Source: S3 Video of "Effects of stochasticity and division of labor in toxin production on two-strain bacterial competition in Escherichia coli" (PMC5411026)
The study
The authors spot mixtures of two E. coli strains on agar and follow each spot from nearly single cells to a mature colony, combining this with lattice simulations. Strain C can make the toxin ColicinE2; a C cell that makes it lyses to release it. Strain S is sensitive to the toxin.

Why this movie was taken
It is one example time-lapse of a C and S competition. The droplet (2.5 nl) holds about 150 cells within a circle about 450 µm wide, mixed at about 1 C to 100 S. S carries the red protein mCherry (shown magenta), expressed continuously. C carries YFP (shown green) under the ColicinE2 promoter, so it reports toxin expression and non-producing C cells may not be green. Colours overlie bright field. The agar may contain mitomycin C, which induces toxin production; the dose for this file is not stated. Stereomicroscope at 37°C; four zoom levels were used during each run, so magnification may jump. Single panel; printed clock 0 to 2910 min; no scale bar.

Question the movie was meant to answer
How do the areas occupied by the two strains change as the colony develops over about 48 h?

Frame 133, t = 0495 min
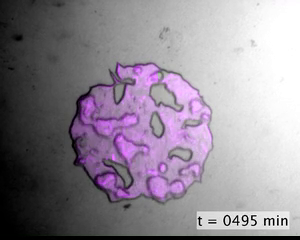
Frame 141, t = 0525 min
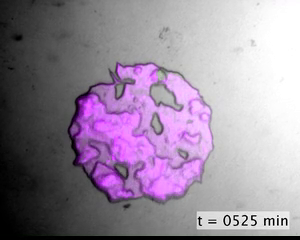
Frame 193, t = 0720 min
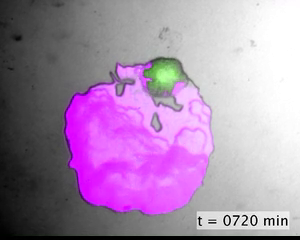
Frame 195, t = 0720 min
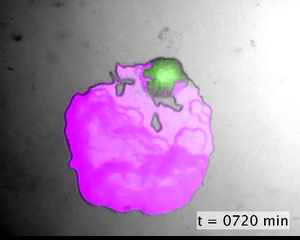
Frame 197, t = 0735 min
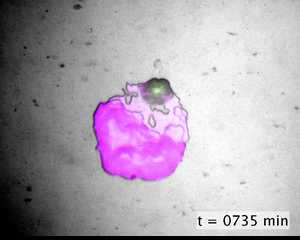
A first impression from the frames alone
Gaps in the S sheet act as local clocks of arrest, and the first may stop closing before YFP is visible. Seen: between about 480 and 525 min, the holes far from C fill while the large hole beside C barely shrinks. The teardrop hole keeps narrowing a little longer and then keeps its outline for hours, except where C later reaches it. YFP is first detectable only at 495 min. Inference: each hole records when nearby S stopped dividing, so together they could map the inhibition front at high resolution. Stalling near C at, or just before, first YFP would mean that the first toxin release came from producers too few or too dim to see. Known: YFP needs time to mature and early producers lyse, so a reporter can lag behind toxin action.

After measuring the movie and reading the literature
Gaps freeze near the toxin producers first
In one colony, gaps in the sheet of sensitive bacteria stopped closing beside the toxin-making patch while distant gaps filled in, and this difference appeared about 15 to 30 minutes before the patch looked green.

The limits come first. This is one colony, with five trackable holes, no toxin-free control and no raw YFP channel. The pattern can be confirmed; its cause and the exact lead over YFP cannot.

When sensitive E. coli spread into a sheet, gaps should close wherever cells keep dividing. Here 3 of 3 holes within 50 px of the toxin-making patch froze, and 2 of 2 holes at 84-105 px closed at an undiminished edge speed. Since speed per unit edge falls, hole size is not the reason, and the order survives three thresholds.

Interior margins cut into 12-px blocks agree. At 420-435 min speed is unrelated to distance from C. From 465-480 min it rises with distance at 3 of 3 thresholds, with 0 of 21 far blocks stalled against 4 of 8 within 35 px. By 510-525 min, 12 of 17 blocks within 50 px are still and 0 of 14 beyond (threshold 12). At 495-510 min the best centre lies within about 9 px of the patch, which registers with the single founder circled in S2D Fig. At 465 min it does not, so the early pattern is less specific.

Green at C is indistinguishable from noise to 480 min and clear at 495. The robust lead is therefore 15-30 min, one or two frames. Some near margins look still from 435 min, but these are very few blocks, some were still even earlier, and the far side of the nearest hole is as early as the near side. A longer lead, a front speed, and an order within that hole are not supported.

Toxin is the likely agent. In the other three experimental movies S also stops before or without visible YFP, locally in two, though none has usable holes. Crowding is the main rival: second layers start when the gradient appears, but far gaps close beside them. The delay of YFP may reflect few producers, their lysis and display thresholding; maturation under 12 min explains only part.

The paper already says that this C population halts S, that its founder was barely identifiable early, and that some C cells were recognised only from toxin effects. Its quoted 100-400 um range is compatible with the roughly 70-240 um seen here. Its analysis fills holes and the figures opened do not plot arrest by distance. Distance-dependent colicin arrival in a monolayer is published (PMC7372221). What is left is a simple readout: a new case of a known kind. Deciding it needs raw images of several C spots and toxin-null spots.

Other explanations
1. Hole size or shape alone, 5%. Against: edge speed, not only area, falls; the teardrop freezes while the larger lower hole closes at constant speed.

2. Crowding, or growth switching into a second layer, 10%. For: second layers appear from about 465 min, the time the gradient appears. Against: far gaps keep closing beside second layers; near C both gap edges and second-layer islands stay still (by eye). Not excluded without a toxin-null spot.

3. Nutrient competition or contact with C, 3%. The patch is tiny then, yet arrest reaches 50-70 px.

4. Threshold or display artefact. About 3% for the distance order (same at three thresholds). About 25-30% for the apparent lead over YFP, because the YFP display threshold is unknown and the lead is one or two frames.

5. Toxin from another, unseen C clone, 5%. S2D Fig circles one founder, which registers at about (165,69).

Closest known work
PMC5411026 (source, opened): same spot, same halt of S, and C inferred from toxin effect; no arrest-by-distance measurement found.
PMC7372221 (opened, passages), nearest for the principle: colicin flowing into a monolayer, cells farther in dividing longer before exposure. Differs: colicin E8 acting on E2 producers, single-cell lysis readout, no gaps.
PMC4032534 (opened, passages): ColicinE2 inhibits S division, range 100-400 um; range treated as a parameter.
PMC4353708 (opened, passages): cea/cel reporter dynamics, YFP maturation <12 min; bears on the lag.
PMC7055308 (opened, passages): timing of ColicinE2 release and competition; no gap readout seen.
PMC5292716, PMC5916893: search hits only, not opened.
Left as new: using gap closure in a sensitive sheet as a local arrest readout in one colony.

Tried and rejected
- My earlier claim of a 30-60 min lead and a 1.5-2 um/min front: withdrawn after the block test.
- Near-to-far order inside the near hole: not supported; its lower bright-field outline is still as early as its upper one.
- Whole-outline arrest map: rho 0.74 with distance from C, but best centre at the grid corner, and lower mask edge clipped.
- Same fit in S1: (156,64), only roughly among the three founders; in S2 it failed, because the mask misses dim S.
- Bright-field last-change map: earlier near C at 30-60 px, but not monotonic beyond 80 px (660 then 645 min) and late at 22-30 px, where C grows in.
- Best centre wanders at 465 and 525 min.
- YFP maturation as the sole cause of lag: unlikely.
- Searches for a published gap-closure assay found none; titles and abstracts only.

